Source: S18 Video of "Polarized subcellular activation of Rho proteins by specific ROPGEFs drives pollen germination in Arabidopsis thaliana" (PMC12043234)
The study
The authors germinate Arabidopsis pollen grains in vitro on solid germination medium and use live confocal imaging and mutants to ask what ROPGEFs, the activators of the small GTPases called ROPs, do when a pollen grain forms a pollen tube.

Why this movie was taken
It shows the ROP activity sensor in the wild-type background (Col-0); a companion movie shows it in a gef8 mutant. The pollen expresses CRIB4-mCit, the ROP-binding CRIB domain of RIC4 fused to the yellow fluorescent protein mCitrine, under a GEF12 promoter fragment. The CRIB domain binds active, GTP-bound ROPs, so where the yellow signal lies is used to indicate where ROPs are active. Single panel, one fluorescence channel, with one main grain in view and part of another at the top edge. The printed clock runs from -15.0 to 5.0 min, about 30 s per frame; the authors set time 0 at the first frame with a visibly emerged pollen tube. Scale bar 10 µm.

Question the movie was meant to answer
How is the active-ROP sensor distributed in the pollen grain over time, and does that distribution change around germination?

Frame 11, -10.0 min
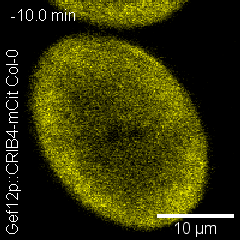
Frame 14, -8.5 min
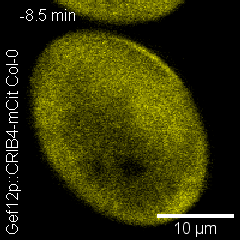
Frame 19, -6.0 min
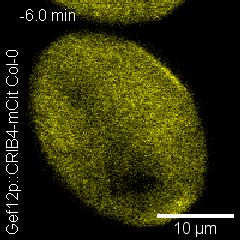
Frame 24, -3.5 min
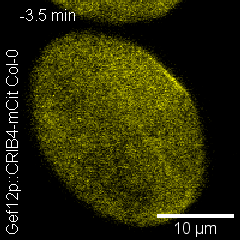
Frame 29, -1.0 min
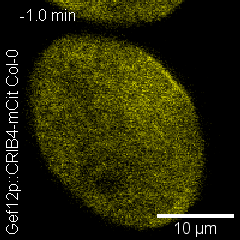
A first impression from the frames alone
Active-ROP sensor lines the future exit site about nine minutes before the wall yields, then holds without strengthening. Seen: CRIB4-mCit forms a faint edge by about -10 min and a sharp line by -8.5 min. The line stays on the same flank to about 0.5-1.0 min, its contrast level or slightly falling, and the bulge emerges there. Inference: the grain commits to a site early, and ROP activity at the membrane does not ramp up to trigger emergence. The delay may be the time needed for secretion and wall weakening, so the timing of exit may be set downstream of ROP. That the sensor marks the site is what the movie was made to test; the long plateau is the less expected part.

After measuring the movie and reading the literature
Pollen marks its exit site minutes beforehand
In one germinating pollen grain, a sensor for an active growth switch lines the cell edge about ten minutes before the tube pushes out, slides a few micrometres along the edge to the exit point and stays at about the same strength until the wall bulges, much as the authors already report and plot.

First, what cannot be said: no movie here varies secretion, wall or pressure, or carries a membrane marker in the same grain. Why the tube waits is untested.

What is seen, in 1 of 1 wild-type CRIB4 grain: an Arabidopsis grain has no fixed door, and here the sensor for active ROP draws a thin line on one flank well before exit. Edge contrast is near zero until -12.5 min, is at or above threshold in 22 of 22 frames from -10.0 to +0.5 min, reaches full strength at -8.5 and is gone by +1.5. It is not frame blending. The same method finds GEF8's early patch and none above threshold in GEF12, which shares promoter fragment and tag, although GEF12 creeps upward slightly before exit.

The first reader's level line holds. Local contrast is flat, and over a fixed window it falls slightly. One measure went the other way: the edge rises against the opposite rim. The cytoplasm beneath the site rises at the same rate, and the same ratio climbs in the GEF8 movie without a rim, so this is cytoplasm gathering rather than a membrane ramp.

One addition matters. The line moves: its centre shifts from about 66-70 to 42-45 degrees, about 4 um, and then stands still where the bulge forms. Early on, the grain has picked a flank, not a point.

The wider inference is weaker. The paper finds accumulation in 12 of 12 grains but continuous persistence in only 4 of 12, and individual traces differ, the strongest rising late. In the one gef8 movie the patch is later and weaker, and its local contrast declines, yet a tube emerges. A constant sensor level would also follow from a saturated probe. Timing set downstream of ROP remains possible, at about 30%.

The paper has the core already: mean maximum at 8.5 min before germination, mean duration 13.7 min, this grain's kymograph with its oblique drift in Fig 4D, and S7 traces. Drift is put into words for GEFs, not, as far as I found, for CRIB4. SEC3A was earlier shown to mark the site before any shape change, and vesicles and actin to polarise first. What is left is a number for the drift and the cytoplasm correction, in one grain. The test would be two-colour imaging of many grains with exocytosis or osmolarity varied.

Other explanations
1. Flattened flank, crowding or focus change producing a rim for any label (about 7%). For: outline area falls about 6% from -10 to -4.5 min and the flank flattens. Against: GEF12 has no patch above its threshold. But GEF12's contrast creeps up (+0.016 +/- 0.015 per min) to 0.35 at -2.0 min, which would just cross the main movie's 0.33 line in that one frame, so a small nonspecific part is not excluded.
2. A real rise in membrane ROP activity hidden by bleaching (about 15%, lowered after). For: rim ratio rises. Against: the cytoplasm below rises equally; the same ratio rises in the GEF8 movie while its edge/subcortex is flat near 1, so the ratio is nonspecific.
3. The sensor is saturated, or prolongs ROP-GTP, so the level reports the probe (about 25%). Untested.
4. Another signal sets the moment, such as calcium elevations or the second GEF phase (about 35%). The paper describes both; untested in this grain. Rivals 2-4 can coexist.

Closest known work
Nearest: PMC12043234 (source, opened): same grain, sensor, timing, persistence; the drift is visible in its Fig 4D. Left as new: only the number for CRIB4 drift and the finding that edge gain follows the cytoplasm rather than a membrane ramp, in one grain. PMC5225640 (opened, selected passages): SEC3A-GFP moves to the future germination site before any shape change, with an oscillating signal, and is needed for wall deposition; exocyst, not active ROP. PMC4404733 (opened, selected passages): ARO1-GFP and actin polarise before germination, then bulging and tip growth; no ROP sensor there in what I read. Refs 29 and 62-64 on RIP/RIC/BDR at the site are cited by the source and were not opened.

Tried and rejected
Fixed 1-4.5 px shell: missed the line because the outline lies about 5-6 px outside the membrane; replaced by a peak search. Duplicate or blended neighbours: frame noise correlation about 0. Bright arc near 300 degrees: printed scale bar. Drift as an effect of a fixed origin: persists with a moving centroid. Rise of the rim ratio as a membrane ramp: explained by cytoplasm. "The gef8 patch fades before exit": true for local contrast (-0.018 to -0.023 per min) but not for edge over opposite rim, which is flat (+0.013 +/- 0.026). Neighbour as bleaching reference: imperfect, its rim fluctuates. First-frame outlines in S15 and S19 are wrong, as is main frame 5's area.

